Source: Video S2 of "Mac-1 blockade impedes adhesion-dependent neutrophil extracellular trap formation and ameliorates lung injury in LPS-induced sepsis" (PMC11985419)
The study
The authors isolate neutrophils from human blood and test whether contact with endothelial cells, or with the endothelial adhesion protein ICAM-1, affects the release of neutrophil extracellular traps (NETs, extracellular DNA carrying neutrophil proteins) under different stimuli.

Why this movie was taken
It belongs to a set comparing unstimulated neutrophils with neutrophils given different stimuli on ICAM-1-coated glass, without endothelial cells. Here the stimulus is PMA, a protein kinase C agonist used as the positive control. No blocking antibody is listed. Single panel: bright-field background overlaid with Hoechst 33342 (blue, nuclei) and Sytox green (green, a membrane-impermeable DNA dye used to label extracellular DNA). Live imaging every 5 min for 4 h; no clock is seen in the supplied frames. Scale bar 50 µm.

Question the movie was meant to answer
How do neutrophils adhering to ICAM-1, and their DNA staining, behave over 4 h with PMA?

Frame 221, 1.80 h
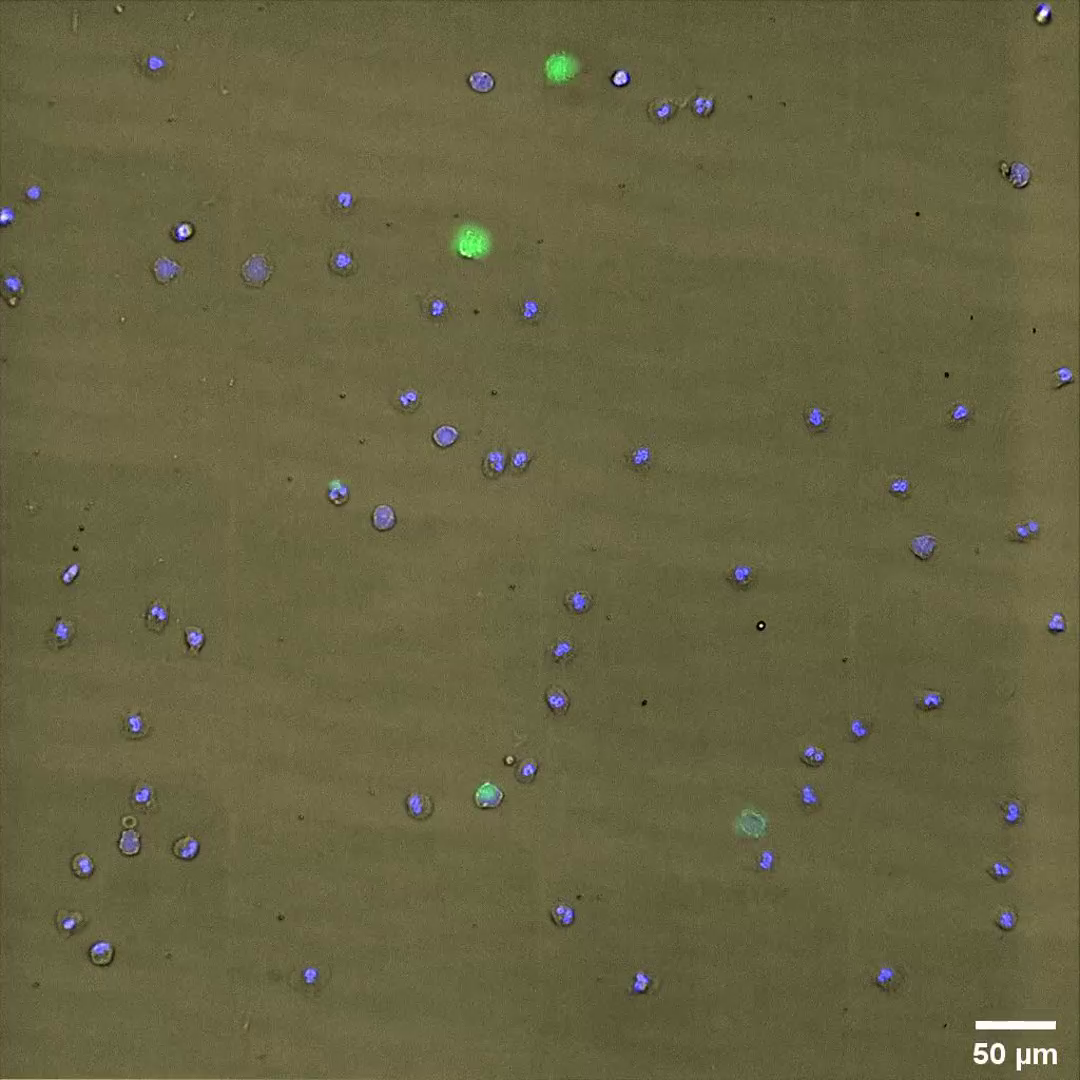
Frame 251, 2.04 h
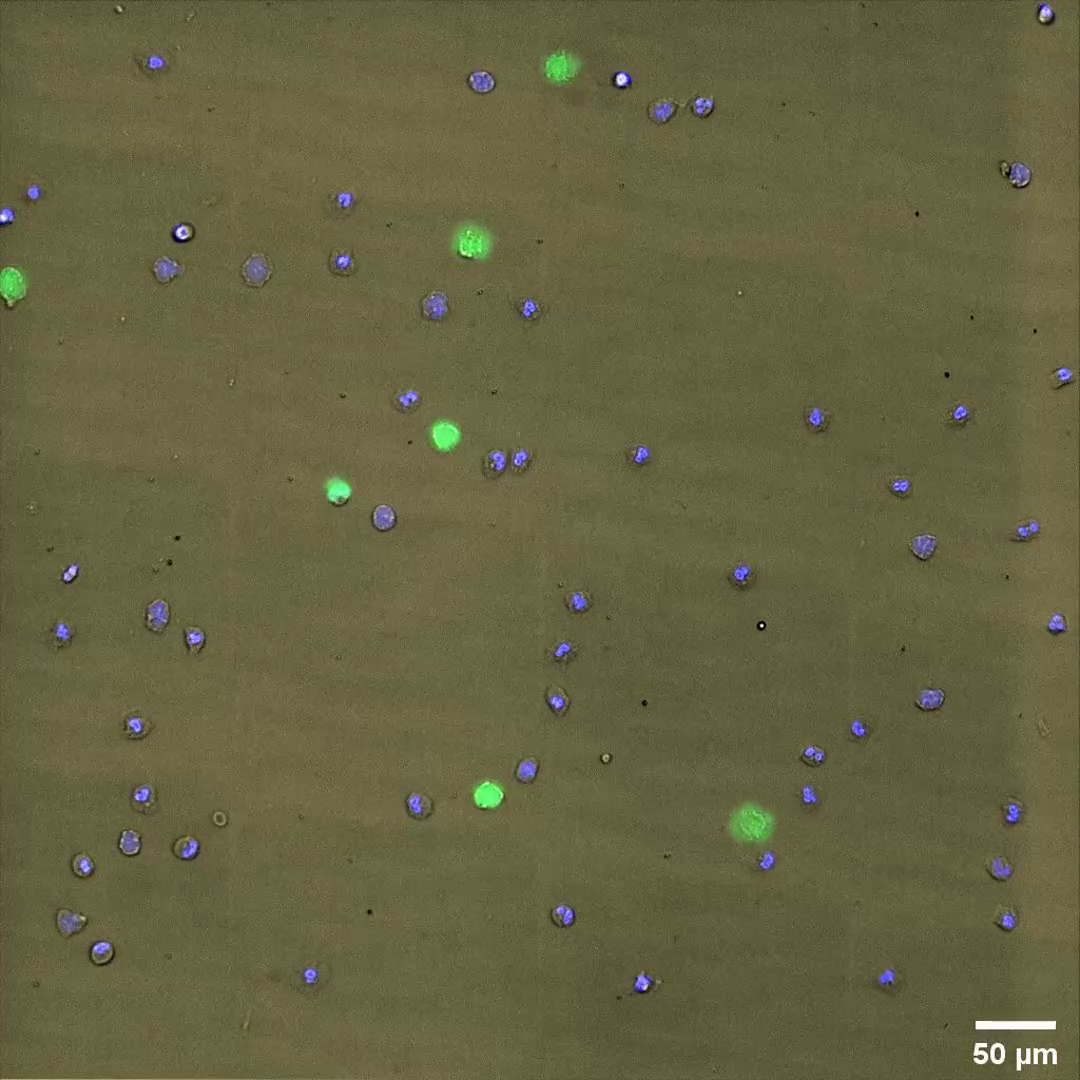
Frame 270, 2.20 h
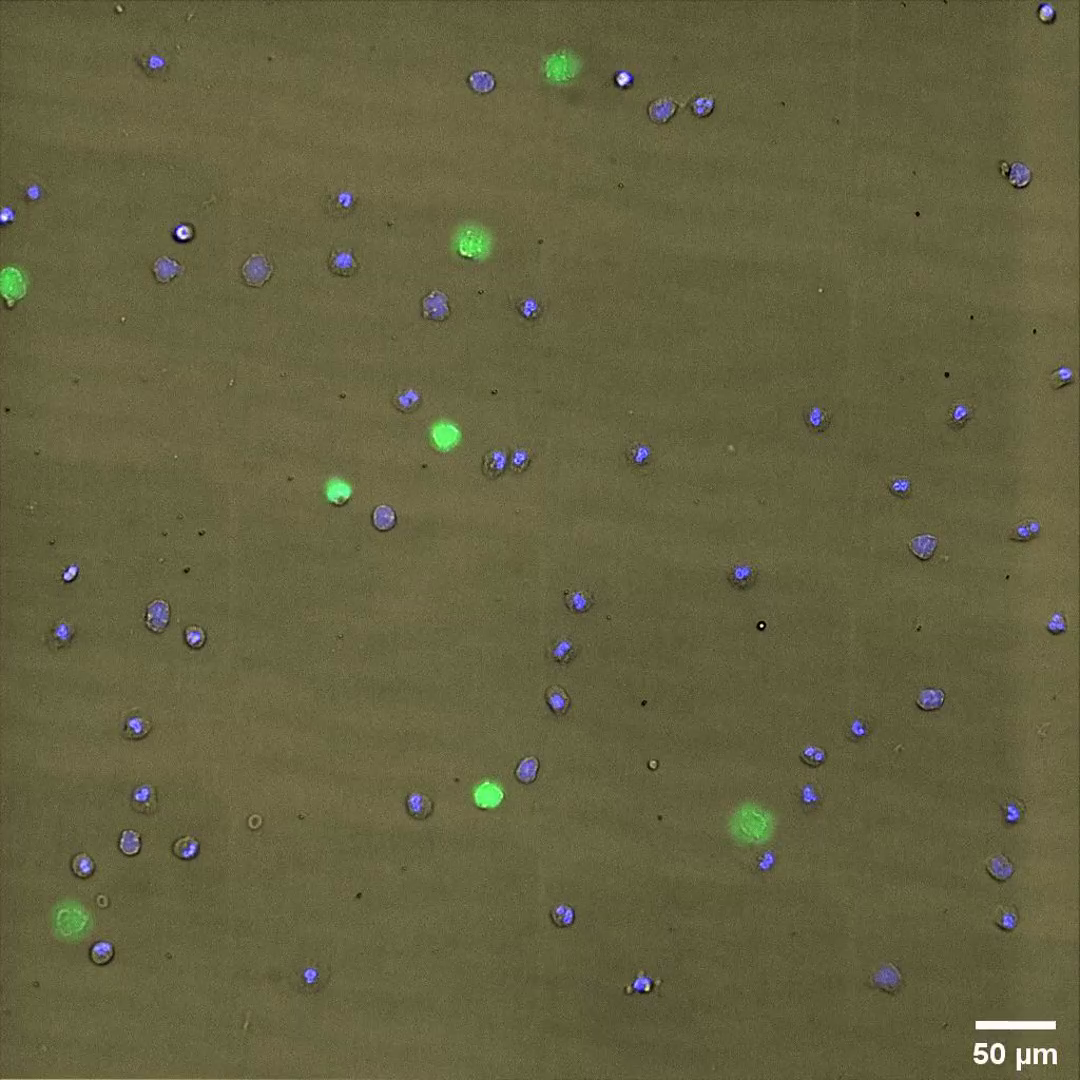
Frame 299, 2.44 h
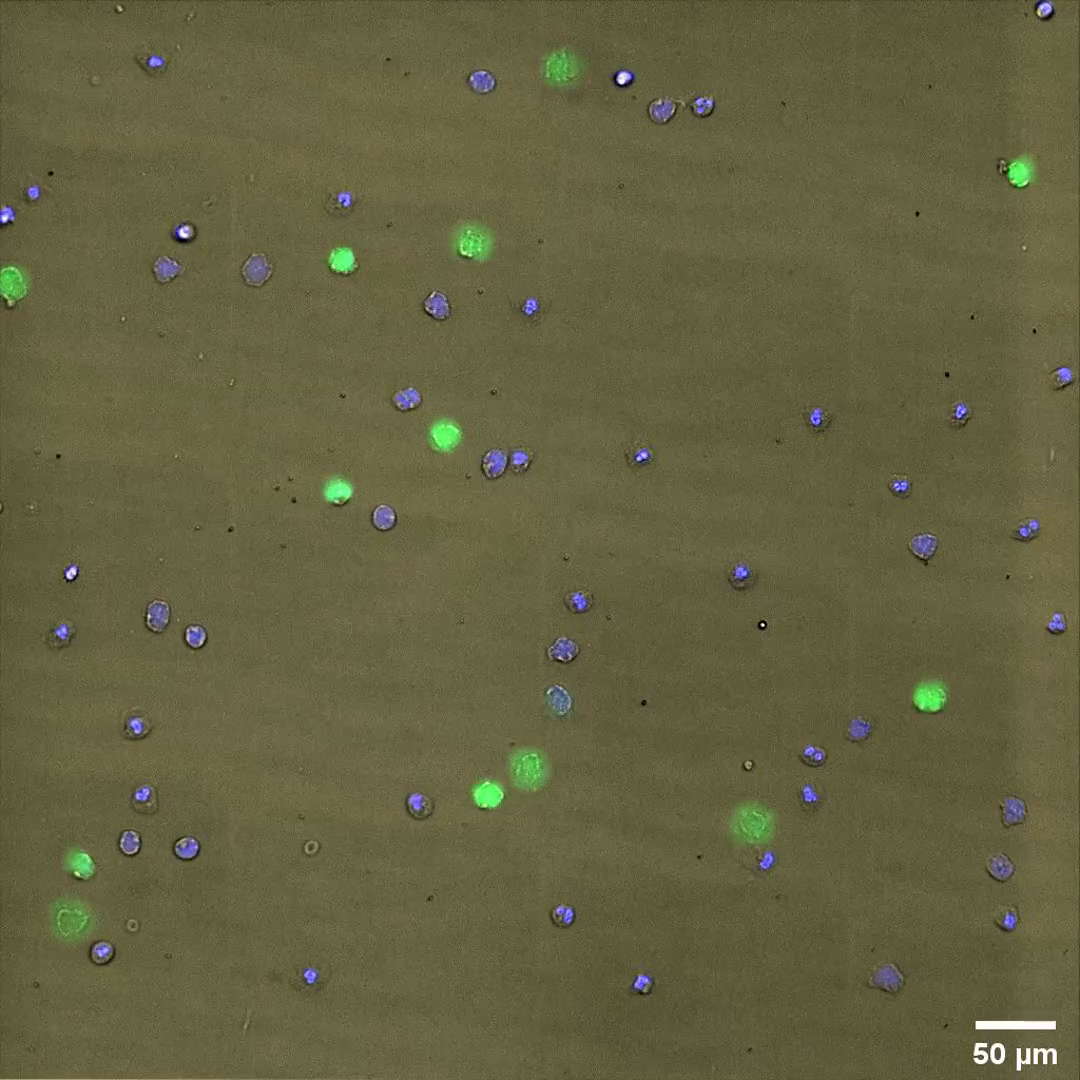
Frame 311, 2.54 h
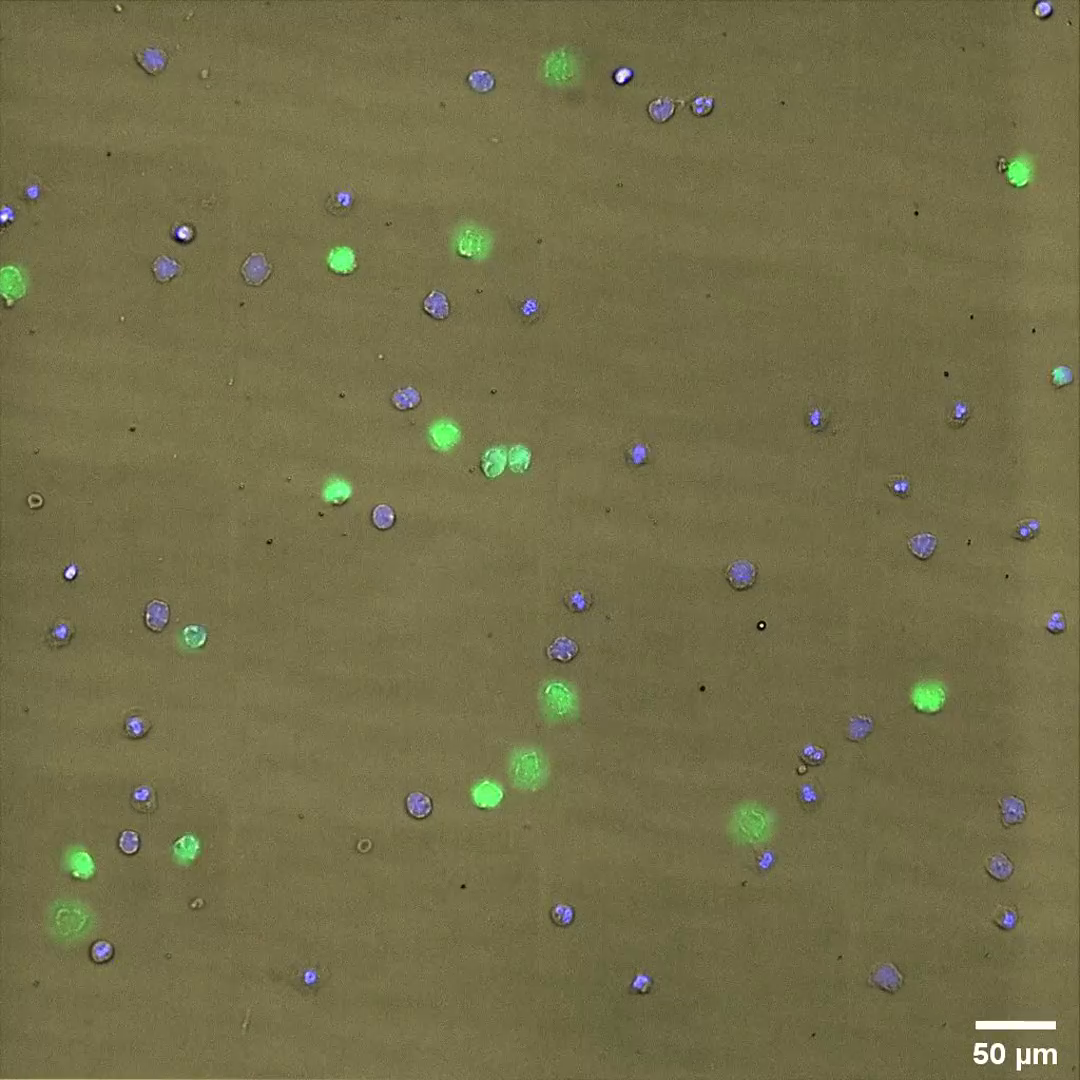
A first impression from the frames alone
Some neutrophils decondense their chromatin early but remain sealed for about two hours. Seen: the right-of-centre cell loses its lobes by 1.80 h and still excludes Sytox at 4.00 h with almost the same angular outline. The upper-left cell is also diffuse by about 2 h and sealed at the end. Other cells rupture within about 5 to 15 minutes of swelling. Established: chromatin swelling is often treated as committing the cell to rupture. Inference: decondensation and membrane failure may be separately controlled, and a flat, still-spread cell may have enough membrane reserve or cortex to accommodate swollen chromatin. These cells would be missed by a Sytox-only count although they have entered the pathway.

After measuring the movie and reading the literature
Swollen neutrophil nuclei wait varying times before rupture
After PMA, most neutrophils in this movie lose their nuclear lobes first and let in a membrane-impermeable DNA dye later, after a wait of minutes to about two hours; the two highlighted cells sit at the long end of that spread and nothing shown makes them a separate kind of cell.

What cannot be settled comes first: recording ends at 4 h, so later rupture of the two highlighted cells is untested, and no 3D, actin, lamin or membrane marker exists to test why they waited.

Neutrophils making traps after PMA unravel the nucleus and then lose the plasma membrane. The first reader saw two cells where the second step did not follow, contrasted them with cells rupturing in 5-15 minutes, and suggested separate control.

The cells are real. The movie holds 49 images at 5 min spacing. The right-hand cell goes from lobed at 100 min to diffuse by 110 min; the upper-left cell becomes diffuse at about 100 min. Neither crosses the Sytox threshold by 240 min. But the right-hand cell gains faint green in its last 20 min while three comparable cells do not, so it had probably begun to leak.

The contrast with other cells fails. Of 50 cells that swelled or ruptured, 44 turned green after 0-115 min (median about 35 min including censored cells), only 18 of those 44 within 15 min, and six were still sealed. Under one strict definition of swelling most ruptures were fast, 25 of 42. One rate describes the waits, and predicts 8.7 sealed cells at the end against 6 seen. Against this, only 12 cells could be followed for 130 min, and 2 stayed sealed where 0.65 were expected (P = 0.13; 0.07 if the pair is left out of the fit). A small resistant group is thus neither shown nor excluded.

Swollen nuclear area, a proxy for footprint, did not predict the wait in either PMA movie; a cruder first analysis had pointed the opposite way from the membrane-reserve idea.

The pattern repeats in the one other PMA movie, with Mac-1 blocked, where cells checked by eye stayed swollen 85-120 min before turning green. Nuclei did not enlarge as a population in the unstimulated, LPS and LTA movies.

The source paper reports 4 h Sytox and CitH3 endpoints; no account of this interval was found in its text, Figures 1, 2, 3, 5, 6 or supplement text. Elsewhere it is established. PMC6138659 defines lobed, swollen-but-intact and ruptured phases and reports that small cells rupture sooner and large intact ones accumulate; PMC5423591 reads Hoechst-only cells as intact.

What remains is practical: a Sytox endpoint misses about six of 50 cells already swollen at 4 h. The delay's shape is a mild lead.

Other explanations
(1) A distinct, stably sealed state: 0.12. For: cell 2 flat in green for 140 min; mild excess of 2 vs 0.44-0.65 of 12. Against: no surplus of sealed cells overall, no gain from a never-rupture fraction, and cell 1 may be leaking.
(2) Flat or large cells have membrane reserve, as cause of these two waits: 0.15 (a sub-mechanism that can coexist with the main account). For: published small-ruptures-first effect; cell 1 at the 86th percentile of swollen area; a first-pass area-delay correlation had p = 0.057 (main) and 0.002 (Video5) but in the OPPOSITE direction, larger nuclei shorter waits. Against: cell 2 at the 43rd percentile; cleaned concordance 0.42 (null 0.37-0.63) and 0.48 (null 0.40-0.60). Needed and not possible here: 3D height, actin, lamin and membrane markers.
(3) Focus or dye artefact: 0.03. Against: lobes vanish while area rises, neighbours stay sharp, adjacent cells take Sytox.
(4) Another death mode or slow leak: 0.05. For: cell (484,83) fills slowly from about 160 min and stays cyan without a halo. Against: these nuclei expand rather than condense.

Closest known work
Nearest: PMC6138659 (opened; Neubert 2018). Same: PMA human neutrophils, chromatin expands within a few minutes to the membrane (P2), cell intact until later rupture (P3); mean t1 56, t2 82, t3 116 min; 139-cell onset histograms; small cells rupture sooner, large intact ones accumulate; cortex loss and lower membrane tension. Differs: ICAM-1 surface, Sytox as rupture marker, per-cell delays with censoring, no size effect detected here. Left as new: only the shape of the delay distribution in one movie.
PMC5423591 (opened): Hoechst-only cells read as membrane-intact, PI later. PMC13012954 (opened): live staging with a disintegrated-nucleus class. PMC6781793 (opened): PMA NETosis independent of spreading area; scores decondensed nuclei. PMC6153332 (opened): Sytox Green can leak into living cells. PMC7132277 not available.

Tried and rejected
An earlier estimate that 3-4 of 50 cells should remain sealed at 130-140 min ignored limited follow-up; the simulation with real follow-up gives 0.65 of 12 and replaces it. Never-rupture class: no gain in fit. Early swellers as a slow class: log-rank p = 0.43. First-pass area-delay correlation mixed frames near rupture and ignored censoring; cleaned version null. Peak-drop onset fails in Video5 (median 0, perhaps display saturation). Video5 waits of 170-190 min were false early onsets, and its area segmentation already flags 37% of nuclei as large at 40 min, so its numbers are approximate.

